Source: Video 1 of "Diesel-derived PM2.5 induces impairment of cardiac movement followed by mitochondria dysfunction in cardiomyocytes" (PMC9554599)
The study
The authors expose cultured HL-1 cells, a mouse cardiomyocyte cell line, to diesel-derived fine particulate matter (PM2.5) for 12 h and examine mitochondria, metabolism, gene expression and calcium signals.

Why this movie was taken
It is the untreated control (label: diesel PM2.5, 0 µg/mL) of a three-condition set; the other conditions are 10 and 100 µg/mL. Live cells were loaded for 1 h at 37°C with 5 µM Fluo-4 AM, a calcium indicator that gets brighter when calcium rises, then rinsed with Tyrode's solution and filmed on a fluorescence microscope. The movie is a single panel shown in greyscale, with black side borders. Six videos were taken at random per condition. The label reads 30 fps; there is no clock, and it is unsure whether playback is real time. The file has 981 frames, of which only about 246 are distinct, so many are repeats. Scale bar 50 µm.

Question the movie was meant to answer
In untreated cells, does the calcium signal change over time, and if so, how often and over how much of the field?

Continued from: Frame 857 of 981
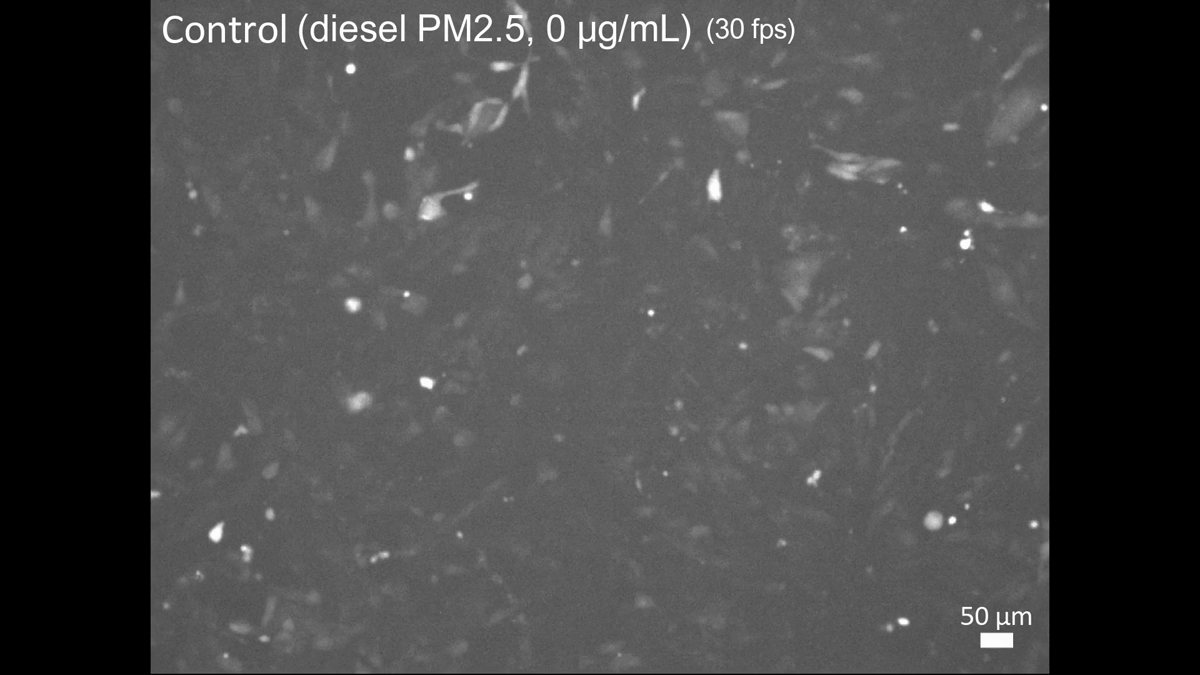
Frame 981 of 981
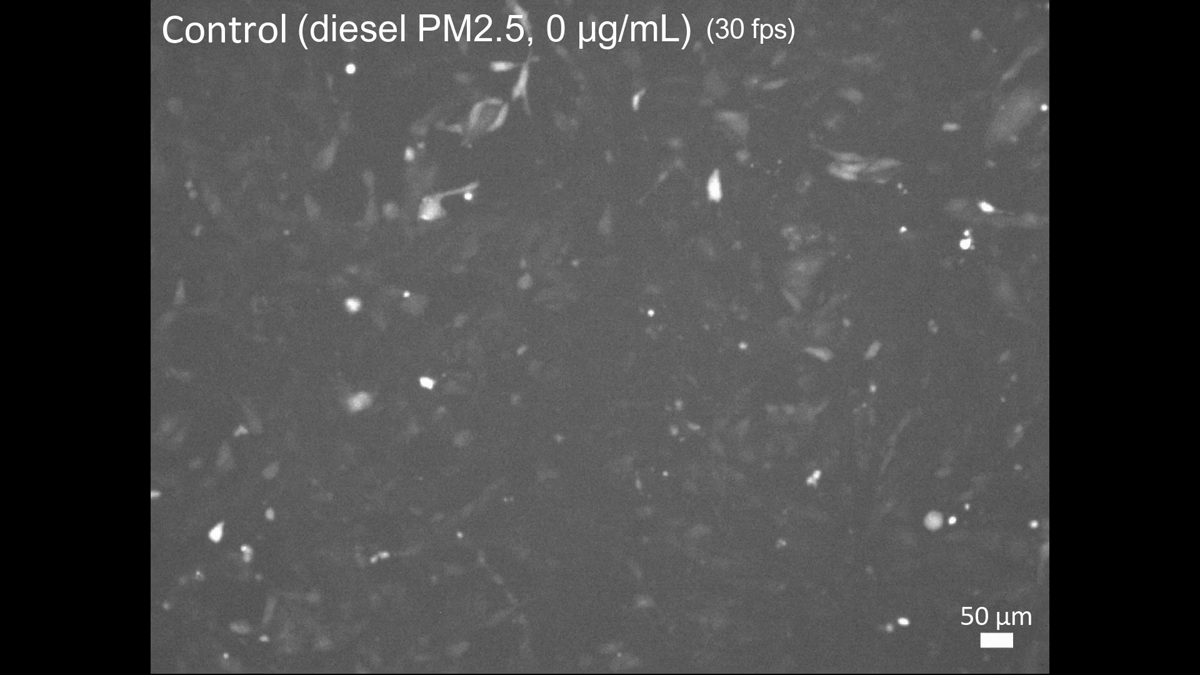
The main group fires near frames 887 and 939 and then clears its calcium almost to resting level as the movie ends. In the last beat the lower-field cells and the broad triangular cell are near their low at frame 932 and bright by 939. The elongated cluster and some top-right cells peak around 946. This repeats the order of the beat near 836, so a lower-to-upper route may be favoured on the right even though it is not fixed. The triangular cell then fades over about 35 frames, whereas it rose within about 7, again separating triggered release from slower SERCA and exchanger removal.

Firing near 835, 887 and 939 gives two intervals of about 52 frames, slightly faster than before. From frame 43 to here, 17 transients average 56 frames apart, near 32 per minute if playback is real time.

The upper-left patch fires near 877 and 919 with the left-edge cells leading, then near 951 to 956, just after the main group and with the order reversed. This is its third early, apparently captured beat. Untreated cells thus show sustained, rhythmic calcium release over much of the right, centre and lower field, while the upper left runs a faster rhythm that the main group only sometimes resets.

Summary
HL-1 atrial cells in this untreated layer release and clear calcium rhythmically, with no pacing described. In cardiomyocytes generally, an action potential admits calcium through L-type channels, which triggers sarcoplasmic reticulum release. SERCA and the sodium-calcium exchanger then lower calcium, and gap junctions share the excitation. Fluo-4 shows only the resulting calcium changes.

The layer opens with right-sided cells still clearing an earlier transient. Two rhythms then run side by side. The main group, over the right, centre and lower field and including ring-like cells near the top, fires 17 times from about frame 40 to 940, averaging 56 frames: about 1.9 s, or 32 per minute, if playback is real time. The upper-left patch fires about 21 times, usually every 49 frames, starting at the left edge. Three times (near frames 450, 678 and 955) it fires early, just after the main group and in the reverse order, as if captured and reset by it. Each rise takes a few frames, whereas decay takes about 30 or more in most right-sided cells. Transient size changes little, so release and clearance stay roughly balanced.

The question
Yes: calcium changes repeatedly in untreated cells. The movie answers this clearly. It gives frequency in frames for both rhythms, but conversion to seconds depends on the uncertain playback rate, and repeated images limit each timing to about four frames.

Rhythmic change is detectable over roughly two fifths of the imaged area, nearly all of it at the main interval and a small part, at the upper left, at the shorter one. That share depends on the detection threshold: glow around bright cells inflates it and faint cells are missed, so it is not a fraction of cells. One field cannot represent the whole control condition or show a PM2.5 effect.

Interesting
First, the upper-left patch behaves like a second, faster pacemaker that is weakly coupled to the main group. It ignores main beats that come soon after its own firing, probably because it is refractory, and is captured when about 30 frames have passed. I am confident of the two rhythms and fairly confident of the reversed order in the captured beats; refractoriness and weak gap junctions are inferences. Other work finds pacemaker current in only about 30% of HL-1 cells and gap-junction coupling as the main determinant of conduction speed in HL-1 clones (PMC3938655). Voltage imaging, a gap-junction blocker and pacing of one region would test this.

Second, the main beat has no single visible origin. Lower-centre cells precede the broad triangular cell in all 17 beats, by about 3 frames on average, while the ring-like cells, far from them, are usually as early or earlier; cells at the top right change order between beats. The lower-centre lead would correspond to only about 5 mm/s if real time and if conduction is direct, at the slow end of the 4 to 41 mm/s reported for HL-1 clones (PMC3938655). The source may lie outside the field. The rhythm also quickens slightly, with the last three intervals near 52 frames; warming, recovery after rinsing or illumination could contribute. Longer, faster recordings of a wider field would help.

Third, cells handle calcium differently. The triangular cell and the elongated upper-right cluster keep most of their rise half a second after firing, when a cell nearer the top edge has lost most of its own. The cluster's rises are large but sit on a high resting signal, which dye load or thickness could explain. The left-edge spindle cell shows one slow elevation of about five seconds (frames 165 to 320) with no beat-like onset. Ratiometric imaging and SERCA or exchanger inhibition would separate clearance from resting calcium.

